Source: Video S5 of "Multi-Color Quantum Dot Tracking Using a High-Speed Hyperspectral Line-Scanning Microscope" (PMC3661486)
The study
The authors build a line-scanning microscope that records a spectrum at every pixel, and use it to track single membrane proteins labelled with up to eight colours of quantum dot (QD) on living cells.

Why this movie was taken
It demonstrates high-density tracking for diffusion mapping. A live RBL-2H3 (rat basophilic leukemia) cell carries IgE receptors, FcεRI, labelled with eight colours of QD-IgE, imaged at 27 frames per second. The multivalent crosslinker DNP-BSA (1 µg/ml) is added about 20 s into the acquisition. Upper left: localized particles and their tracks over the previous 10 frames (about 0.36 s), coloured by emission peak (500 to about 780 nm). Upper right: map of diffusion coefficient D in 0.116 µm bins, pooled over a sliding window of about 10 s (blue slower, red faster, 0 to 0.2 µm²/s; black insufficient sampling). Bottom: instantaneous D against time; the shaded band is the map's window, red before and green after DNP-BSA, as is the label. Clock in seconds, 2x playback, scale bars 1 µm.

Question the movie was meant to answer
Does receptor mobility vary across the membrane and over time, and does it differ with and without crosslinker?

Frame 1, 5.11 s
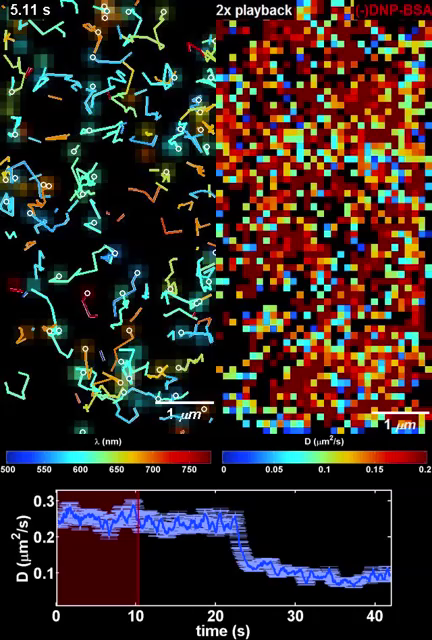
The mast cell's IgE receptors are roaming the plasma membrane in their resting, uncrosslinked state. FcεRI holds IgE tightly through its α chain, while its β and γ chains carry the cytoplasmic signalling motifs. In other work, multivalent antigen bridges IgE-bound receptors, and the resulting aggregates recruit Lyn and Syk and can trigger degranulation. DNP-BSA, with many DNP groups per protein, will test how such bridging changes receptor movement; it is still absent here. The eight emission colours mark chemically equivalent receptors, allowing crowded neighbours to be followed separately.

Many receptors cover several tenths of a micrometre in about 0.36 s, on winding paths expected for D near 0.25 µm²/s, the average across the shaded window. Others stay in compact tracks, and slow bins lie scattered among many at or near the map's 0.2 µm²/s ceiling. Some of this unevenness may reflect transient confinement, since actin is known to corral these receptors, but few steps per bin would produce a similar patchwork even in a uniform membrane. Unsampled bins therefore do not establish receptor-free zones. At this stage, no large, continuous slow domain stands out; mobile receptors dominate throughout the sampled membrane.

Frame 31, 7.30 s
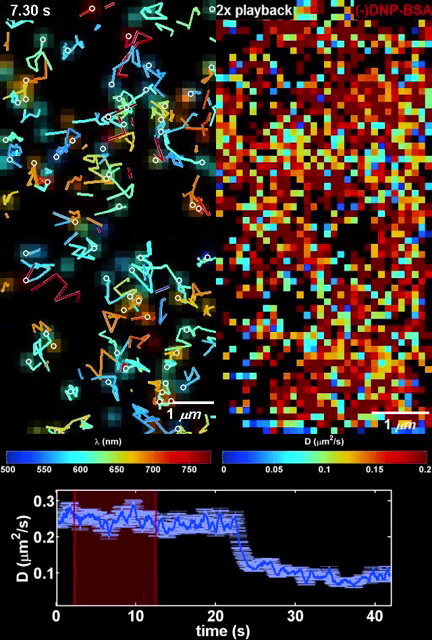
The resting receptors keep diffusing freely, and the membrane shows no sustained change in mobility. Instantaneous D fluctuates around 0.25 µm²/s without a trend, and long, winding tracks still mix with compact ones. At that D, a receptor would typically wander about 1.5 µm in these 2.2 s, so different receptors probably pass through each small membrane patch. This mixing should give uncrosslinked IgE frequent chances to meet neighbours once a multivalent antigen can hold them together.

Many slow bins keep their positions, but successive maps share about 8 of their 10 s of data, so this persistence is weak evidence for lasting actin corrals. The sparsely sampled central membrane is not closed to receptors, since some tracks enter it. The longest apparent jumps could instead join two same-colour receptors, and short tracks may end through QD blinking rather than receptor loss.

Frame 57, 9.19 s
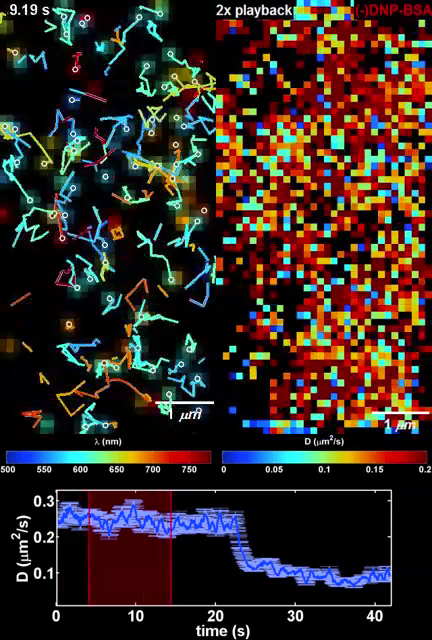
The receptors remain in the same resting steady state: instantaneous D still varies between about 0.2 and 0.3 µm²/s without drift, and fast bins still dominate the map. Differently coloured receptors repeatedly cross and crowd together in the upper membrane, yet within a second the groupings have rearranged. Without antigen to hold IgE together, such proximity apparently does not produce lasting slow clusters, although tracks this short cannot exclude brief binding.

Against this mobile background, a signal near 690 nm reappears in almost the same spot for about 1 s and ends as a tight, boxy track. If it is one receptor, it is probably confined by actin or tethered, since D near 0.25 µm²/s would carry it about 1 µm. A same-colour replacement remains possible. The lower-left corner has lost mapped bins but still contains tracks, so receptors are sparsely sampled there, not excluded.

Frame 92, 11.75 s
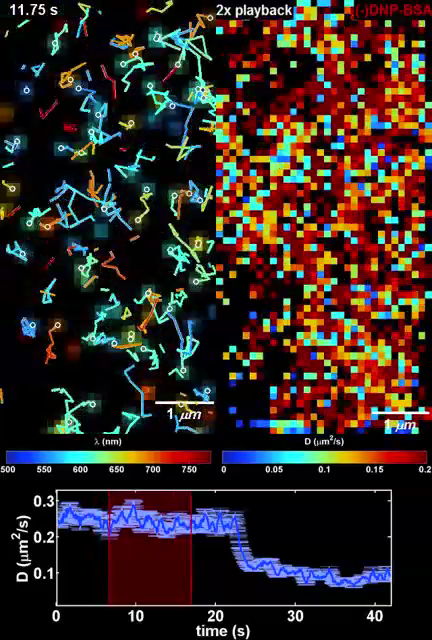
The resting receptors keep moving freely, but their mean mobility settles slightly lower: instantaneous D peaks at about 0.28 µm²/s just before 10 s, then averages about 0.235 across the rest of the window, against 0.25 before. The step is only about 7% and precedes antigen, so it may reflect which receptors are in view rather than a change in the membrane. Crossings between differently coloured receptors form and disperse within fractions of a second across the central membrane, so crowding alone still produces no visible lasting clusters.

Intermediate and slow bins remain grouped left of the membrane's midline, where local actin or membrane composition might hinder diffusion. Long tracks nearby show that mobile receptors still enter this part of the membrane, so any barrier is probably leaky. The successive maps share most of their data, leaving sampling noise as an alternative.

The shaded window reaches about 5 s beyond the clock but still ends near 17 s, before DNP-BSA addition. The current mosaic therefore remains a pre-antigen baseline; later maps can include crosslinked receptors before the live tracks reach that stage.

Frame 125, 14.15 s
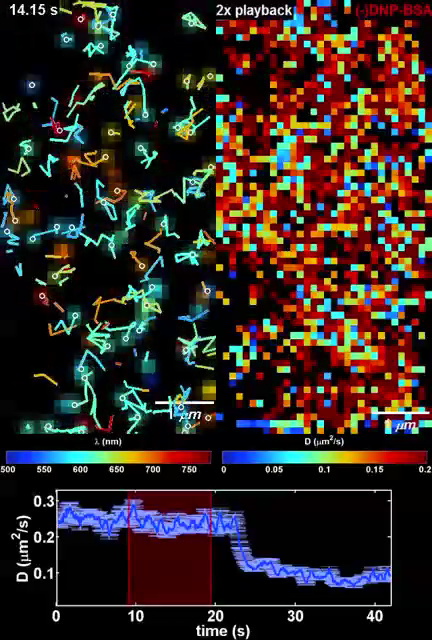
The receptors are still diffusing in their resting state: instantaneous D stays near 0.235 µm²/s, and long winding tracks run across the whole membrane. A crowd of differently coloured receptors on the right near 13 s has largely loosened within about 0.7 s, as expected if uncrosslinked IgE receptors meet without being held together.

The broad group of intermediate bins left of the midline has thinned as the window moved on, which favours sampling noise over a lasting domain there. A smaller slow patch, about 0.4 µm across, persists above it. Receptors emitting near 700 nm recur around this patch and one now makes a compact track, so a single slow receptor could dominate these bins. Local actin confinement is also possible, but longer tracks passing through the area suggest any barrier would be leaky.

The window now ends near 19.5 s, making this one of the last fully pre-antigen maps.

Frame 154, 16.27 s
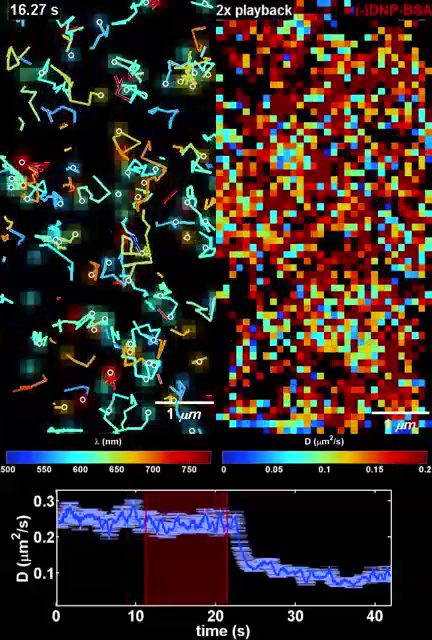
The receptors are still moving freely and there is no sign yet of antigen crosslinking them: instantaneous D up to the window's end stays near 0.23 to 0.25 µm²/s, and long, winding tracks remain common. The window now reaches about 21.5 s, so it may already include the first second or so after DNP-BSA addition, although the label still reads (-). The plotted fall starts only around 22 to 23 s. That lag probably covers mixing and delivery of DNP-BSA to the cell, then its binding to enough IgE to form bridges.

Near the upper right edge, tracks of roughly 650 nm recur within about 0.5 µm for nearly 2 s, where a freely diffusing receptor would typically travel about 1.3 µm. Two or three signals of this colour are often present there at once, and the map shows no slow patch, with local bins at least as fast as the rest. Several mobile receptors sharing this part of the membrane therefore explain the recurrence better than one confined receptor. The slow patch left of the midline persists, while intermediate bins have become more prominent at lower right; overlapping windows and sparse sampling keep both tentative.

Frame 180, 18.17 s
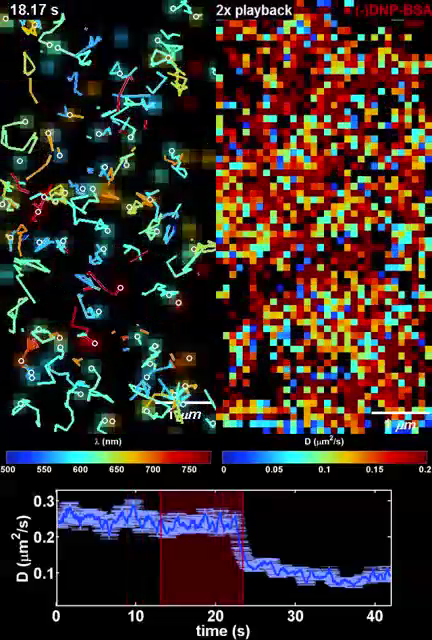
The receptors on the live membrane are still uncrosslinked and mobile, but the map's window now ends near 23.5 s and takes in most of the steep drop in mobility. Mean D roughly halves, from about 0.24 to 0.12 µm²/s, within 1 to 2 s. Such speed probably reflects DNP-BSA bridging many IgE receptors almost together. Membrane drag rises only weakly with aggregate size, so bridging alone may not explain the halving; attachment to actin or membrane partners could add to it. The (-) map remains mostly fast because the slowed receptors supply only about its last second.

Left of the midline, the small slow patch has largely dissolved, favouring a transient slow receptor or sampling noise over a lasting corral. In the lower half, receptors of several colours converge near 17.9 s and separate within about 0.3 s, so no bridging is evident yet. Near the upper right edge, 650 nm tracks still recur after about 4 s, yet bins there stay fast, so repeated visits by mobile receptors remain more likely than confinement.

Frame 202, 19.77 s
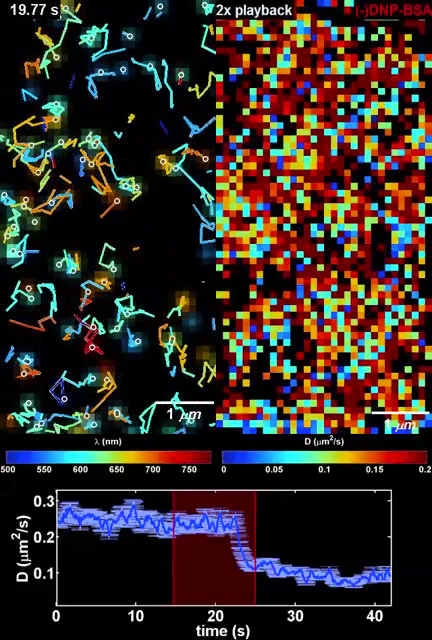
The tracked receptors are still mobile at this clock time, but the map, whose window now reaches about 25 s, contains roughly 2 s of slowed motion. Slow bins have become slightly more common, with about a quarter now below 0.1 µm²/s against a fifth at rest. They lie across the membrane without merging into one domain, which suggests that DNP-BSA slows receptors at many sites rather than from a single focus. The share of membrane that receptors sample is still at its resting level, so slowing has not yet visibly reduced the area they explore.

The steep fall in mean D ends near 0.12 µm²/s by about 24 s, and only a gradual decline follows. This two-phase response probably reflects rapid initial bridging of nearby IgE, then slower aggregate growth or attachment to the cytoskeleton.

In the live tracks, differently coloured receptors crowd together in the lower central membrane near 19.3 to 19.5 s and largely disperse by 19.77 s, so no stable crosslinking is visible yet.

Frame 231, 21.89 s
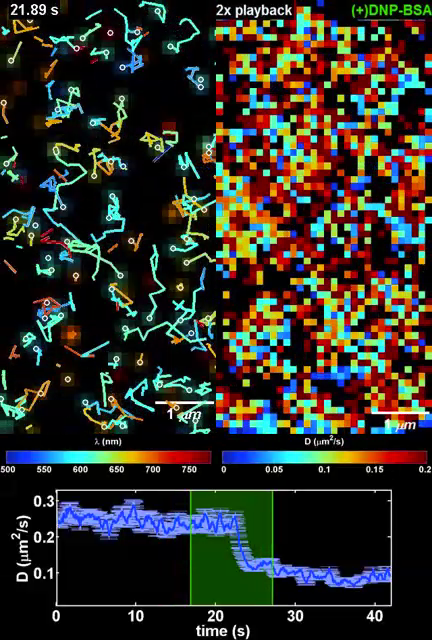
DNP-BSA has now been added, yet the receptors in the live tracks have not slowed: instantaneous D is still about 0.23 to 0.25 µm²/s, and some winding tracks span more than a micrometre. This supports a short lag in which antigen reaches the cell and engages its first IgE, since one DNP-BSA must hold at least two IgE molecules to crosslink receptors.

The map looks further ahead, with its window now ending near 27 s and nearly half its data coming after the fall began. Intermediate and slow bins have spread throughout the sampled membrane, still mixed with fast ones, because each bin averages receptors from before and after the fall. Unsampled gaps have begun to widen although the live membrane carries at least as many localized receptors as before, which favours slowed receptors exploring less membrane.

Left of the midline, receptors near 550 and 700 nm recur together for about 1.4 s. Early bridging is possible, but shared confinement or same-colour replacement would look similar.

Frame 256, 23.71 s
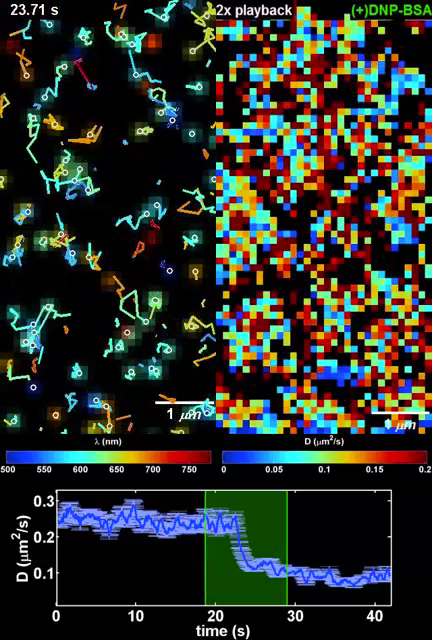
The receptors are now slowing in the live tracks, as expected if DNP-BSA is bridging IgE across much of the sampled membrane. At 22.5 s winding tracks were still long; by 23.4 to 23.7 s they have shortened by roughly a third, matching the fall in instantaneous D from about 0.25 to roughly 0.14 µm²/s. Many tracks are now compact, but some still span most of a micrometre, so some receptors probably remain uncrosslinked or sit in small, mobile aggregates.

Left of the midline, receptors near 750 nm recur within about 0.2 to 0.3 µm from about 22.6 to 23.6 s, beside several other colours. This grouping outlasts the earlier crossings, making it a better candidate for a crosslinked cluster, though neighbours change and similar signals appeared there before the fall, so prior confinement remains possible.

About 60 receptors are still localized at once, as many as just before the fall. The map's widening gaps therefore fit receptors that explore less membrane, rather than a loss of labelled receptors.

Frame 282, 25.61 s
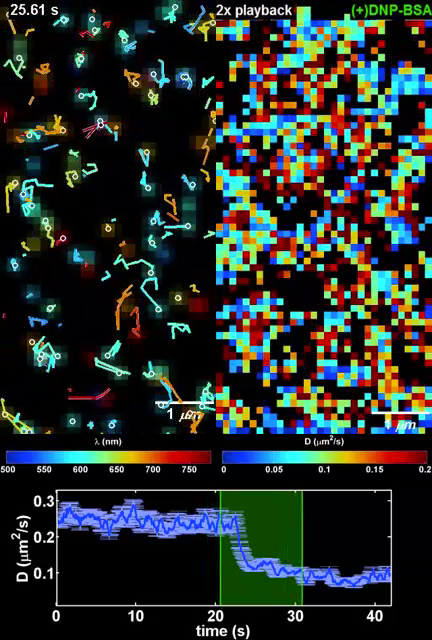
The receptors have left the steep phase and entered the slower one: instantaneous D holds near 0.12 µm²/s, as expected if the first wave of DNP-BSA bridging is largely complete while aggregates keep growing or attaching to actin. The slowing is uneven, with many compact tracks beside some that still span nearly a micrometre. Crowding alone still does not mark crosslinking: a multicolour group above and left of centre at 23.7 to 24.0 s largely disperses by 24.4 s.

The 750 nm signal left of the midline stays within about half a micrometre, with a neighbour near 550 nm beside it until about 25.3 s. That favours a shared aggregate or confinement zone, but by 25.6 s the pairing is uncertain.

About 8 of the map's 10 s now follow the onset of the fall, yet roughly a quarter of sampled bins still exceed 0.16 µm²/s. Mobile receptors probably contribute, but few steps per bin would also scatter estimates upward. Neighbouring bins have begun to resemble each other more than at rest, as expected when slowed receptors linger across adjacent bins, but no continuous slow domain has formed.

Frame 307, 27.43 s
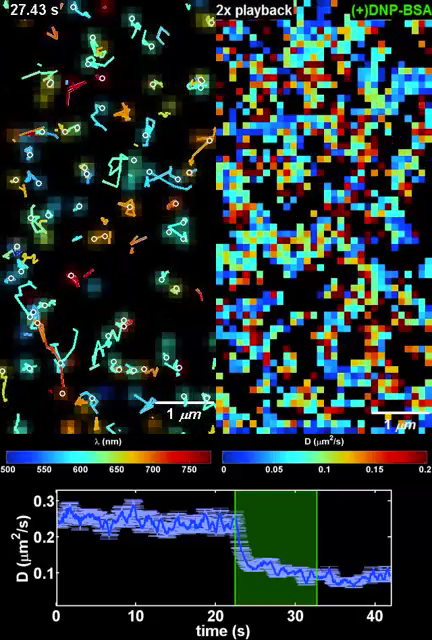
The receptors' slowing pauses before resuming: instantaneous D hovers near 0.12 to 0.13 µm²/s until about 27 s, then drops to about 0.105. The decline is therefore not smooth, though a pause this small could come from which receptors are sampled. The map's window, about 22.5 to 32.7 s, has dropped the pre-fall seconds but still includes the steep fall itself; slow and intermediate bins prevail and fast ones have thinned across the membrane. Slowing at many sites fits antigen bridging IgE wherever it lands, rather than gathering receptors into one domain.

Left of the midline, the 750 nm signal appears more than 0.5 µm from its earlier spot and has no clear 550 nm partner by 27.1 s. Two signals of this colour are visible together at 26.7 s, so this may be a second receptor rather than the first one wandering; either way it weakens the shared-aggregate reading. Near the upper right edge, a signal near 510 nm stays within roughly 0.3 µm for over a second, so it is probably tethered or in a larger aggregate, barring same-colour replacement. A track over 1 µm long at lower left may be a mobile receptor or a linking error.

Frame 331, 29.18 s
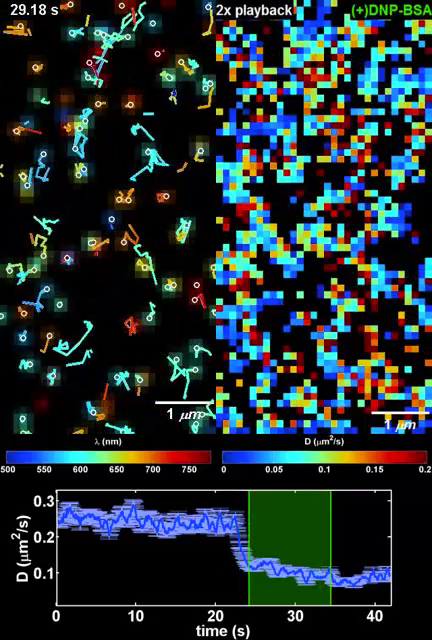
The receptors remain in their slowed state, with instantaneous D near 0.10 to 0.11 µm²/s and little net change in this interval, which leaves only a slow further decline for aggregate growth or actin attachment to explain. The map's window now starts after the steep fall, at about 24.2 s, so it reports slowed receptors alone. About two thirds of sampled bins lie below 0.1 µm²/s. Adjacent bins now resemble each other more than at rest, probably because individual slow receptors linger across neighbouring bins, yet slow patches still interleave with fast bins, so slowing remains widespread and uneven.

The best crosslinking candidate so far lies left of the midline in the upper half. Receptors near 570 and 620 nm recur side by side within about 0.2 µm for the whole 1.75 s, whereas free movement at D near 0.1 would carry each about 0.8 µm. A DNP-BSA bridge could explain this, but the two do not clearly move in step, so shared confinement remains possible, and missed localizations leave gaps in the pair. Nearby receptors still draw tracks around 1 µm long, so the population probably mixes held aggregates with mobile receptors.

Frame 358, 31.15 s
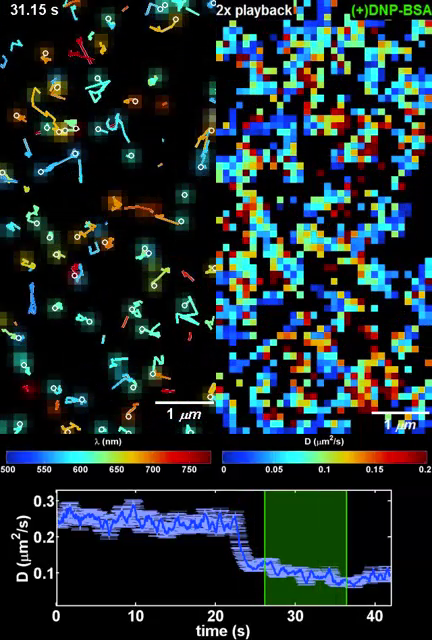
The receptors continue to slow gradually: instantaneous D stays near 0.1 µm²/s during this interval and dips to about 0.07 to 0.08 near the window's end at 36.5 s. Existing aggregates are probably still growing or attaching to actin. The map now lies entirely within the slow phase, but slow and fast bins remain intermixed and no domain has formed.

The 570/620 nm pair gives no evidence of a long-lived bridge. The signals stay close for roughly another second, but the 620 nm partner is lost by about 30.8 s, while the shorter-wavelength track spreads over more than half a micrometre. Separation, blinking or mislinking could explain this.

Left of the midline, a signal near 750 nm recurs within about 0.3 µm across 2 s, despite a gap, where free movement would cover about 0.9 µm. A compact shorter-wavelength track overlaps it at the end, as at the start, so the two may share an aggregate or confinement zone, although same-colour replacement remains possible.

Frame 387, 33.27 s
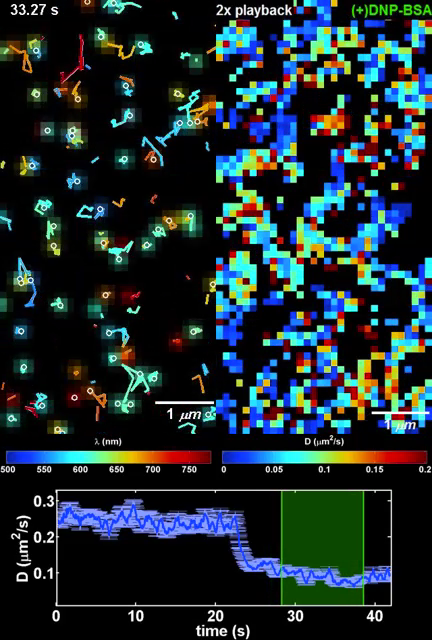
The receptors are still in the slow, crosslinked phase, with instantaneous D near 0.09 µm²/s. The decline levels off at about 0.07 µm²/s around 36 to 37 s and turns slightly upward by the window's end near 38.6 s. Aggregate growth or actin attachment may be approaching a plateau; the small rise could reflect sampling. Slow bins gain some ground in the map, but fast ones persist and no domain forms.

A receptor near 690 nm, just above the membrane's centre, stays in a patch about 0.3 µm across for nearly 2 s, where free movement would cover about 0.8 µm. Without a lasting coloured partner, it may be tethered, corralled by actin or linked to unlabelled receptors. The 750 nm signal left of the midline stays similarly confined until about 32.9 s, but its partner becomes inconsistent, weakening the shared-aggregate reading. To the right of centre, a multicolour group tightens near 32.5 s and spreads into an arc over 1 µm long by 33.3 s, so it is not one stable aggregate.

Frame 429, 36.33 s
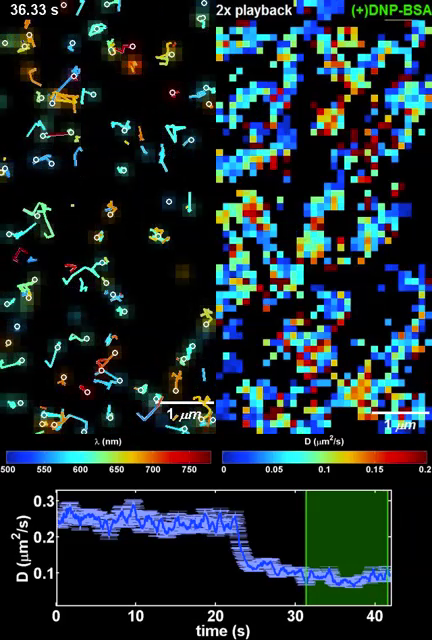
The crosslinked receptors have reached their slowest phase. Instantaneous D bottoms out near 0.07 to 0.08 µm²/s around this clock time, then recovers to about 0.09 to 0.1 by the window's end near 41.6 s. This favours a plateau over continued aggregate growth; the recovery is modest and may reflect which QDs are sampled rather than aggregates coming apart.

Part of the arc right of centre has become a compact group, refining the earlier reading that it was simply dispersing. Receptors near 590 and 650 nm, still drawing longer tracks at 33.8 s, draw together by 34.3 s and stay within about 0.3 µm for 2 s, where free movement would cover about 0.8 µm. Three or four localizations share the spot between 34.7 and 35.4 s. When the two colours are resolved they often lie about 0.2 µm apart, wider than one DNP-BSA bridge would allow, and they do not clearly move in step. Shared confinement, or a looser aggregate with unlabelled receptors, therefore fits better than a bridged pair.

Left of the midline, a signal near 750 nm recurs almost in place from 34.5 s while shorter-wavelength neighbours roam past, so closeness there does not show bridging. The map remains mixed, with wider unsampled gaps.

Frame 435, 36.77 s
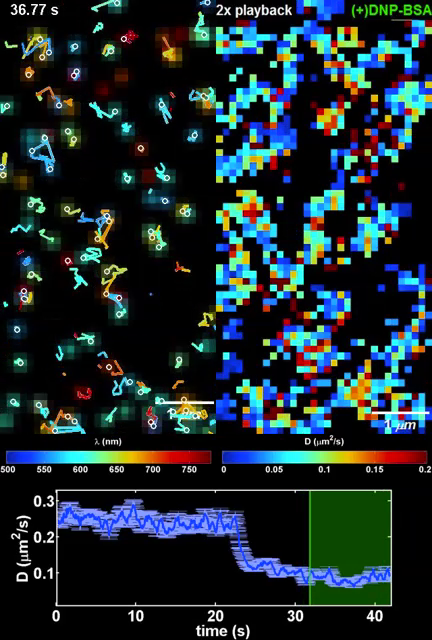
The receptors remain in the slow, crosslinked state, and little changes in this 0.44 s. The map's window now spans about 32 s to the plot's end near 42 s. Mean D starts and ends it near 0.09 to 0.1 µm²/s, so the minimum near 37 s may be only a shallow dip within a plateau. Mobility has thus settled at a little over one third of its resting value, as expected if DNP-BSA bridging and attachment of aggregates to actin or membrane partners have largely run their course.

Right of centre, the 590/650 nm group holds within about 0.3 µm for nearly 2.5 s, again with a third localization beside it, which supports a shared holding zone more than a simple bridged pair. The 750 nm signal left of the midline is the most persistent: it has recurred within about 0.25 µm of one spot since 29.3 s, where free movement would have carried a receptor about 1.6 µm. A tethered or immobilized aggregate is likely, although gaps of a second or so leave same-colour replacement possible. Central tracks still extend about half a micrometre. Together with the mixed map, this indicates widespread but uneven slowing, without a single large slow domain.

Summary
FcεRI receptors carrying QD-IgE diffuse in the mast cell's plasma membrane. Multivalent DNP-BSA can bridge their IgE, and in other work the resulting aggregates start Lyn/Syk signalling [PMC8776166]. Until about 22 s most receptors moved freely: mean D averaged 0.25 µm²/s in the first 10 s and about 0.235 afterwards, and differently coloured receptors mostly met and parted within fractions of a second. Antigen was added at about 20 s. After a 2 to 3 s lag, probably delivery and first binding, mean D halved to about 0.12 µm²/s between roughly 22.5 and 24 s, and live tracks shortened by about a third. After a brief pause a slower decline followed, to 0.07–0.08 near 36–37 s, and D ended near 0.09–0.1 at 42 s. This fits rapid bridging followed by aggregate growth or attachment to actin, though neither was seen directly. Slowing was widespread but uneven: slow and fast bins stayed intermixed, no single large slow domain formed, and mobile tracks persisted among compact ones.

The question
For time and crosslinker, the movie answers clearly within this one cell: the D trace falls soon after DNP-BSA addition and stays low. Map bins below 0.1 µm²/s rise from about 20% (5.11, 14.15 s) to 31% (21.89 s), 63% (29.18 s) and 71% (36.77 s). Map windows extend about 5 s beyond the clock, so the 21.89 s map mixes both states. Without a mock addition, attributing the fall to antigen rests on timing and known biology. For location, the answer is partial. Bins differ before and after antigen, and after it neighbouring bins resemble each other more, probably because slow receptors linger across them. Yet maps about 10 s apart agree only weakly bin by bin (correlation about 0.1 or less), and slow patches reach no more than a small part of the field. Lasting membrane domains are therefore not demonstrated.

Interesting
1. Mean D falls in two phases, to a little over one third of baseline. Membrane drag depends weakly on aggregate size, and in the study's DNP3 movie a two-colour dimer still travels about a micrometre, so bridging alone may not explain this; actin or membrane partners could add to it. Other work describes antigen-crosslinked receptor nanoclusters as immobile [PMC12687437]. The two phases are clear, the cause uncertain. Actin disruption, Syk or Lyn inhibition, and antigen dose series would test it.

2. Some tracks still cover about half a micrometre or more late on, while a 750 nm signal recurs within about 0.25 µm of one spot for over 7 s. Uncrosslinked receptors or small mobile aggregates could coexist with held ones. Moderately sure, since mislinking can lengthen tracks and same-colour receptors can replace each other. Per-receptor D distributions and monovalent hapten competition would help.

3. The sampled membrane shrinks from about 72% to 46% of bins although the number of localized receptors stays about the same, roughly 53 to 60 at a time. Slowed receptors revisiting the same membrane explain this best. Specific bridges are less certain: receptors near 590 and 650 nm stay within about 0.3 µm for nearly 2.5 s, but often lie about 0.2 µm apart and do not clearly move in step. Correlated two-colour motion on longer tracks and mock-addition controls would test this.

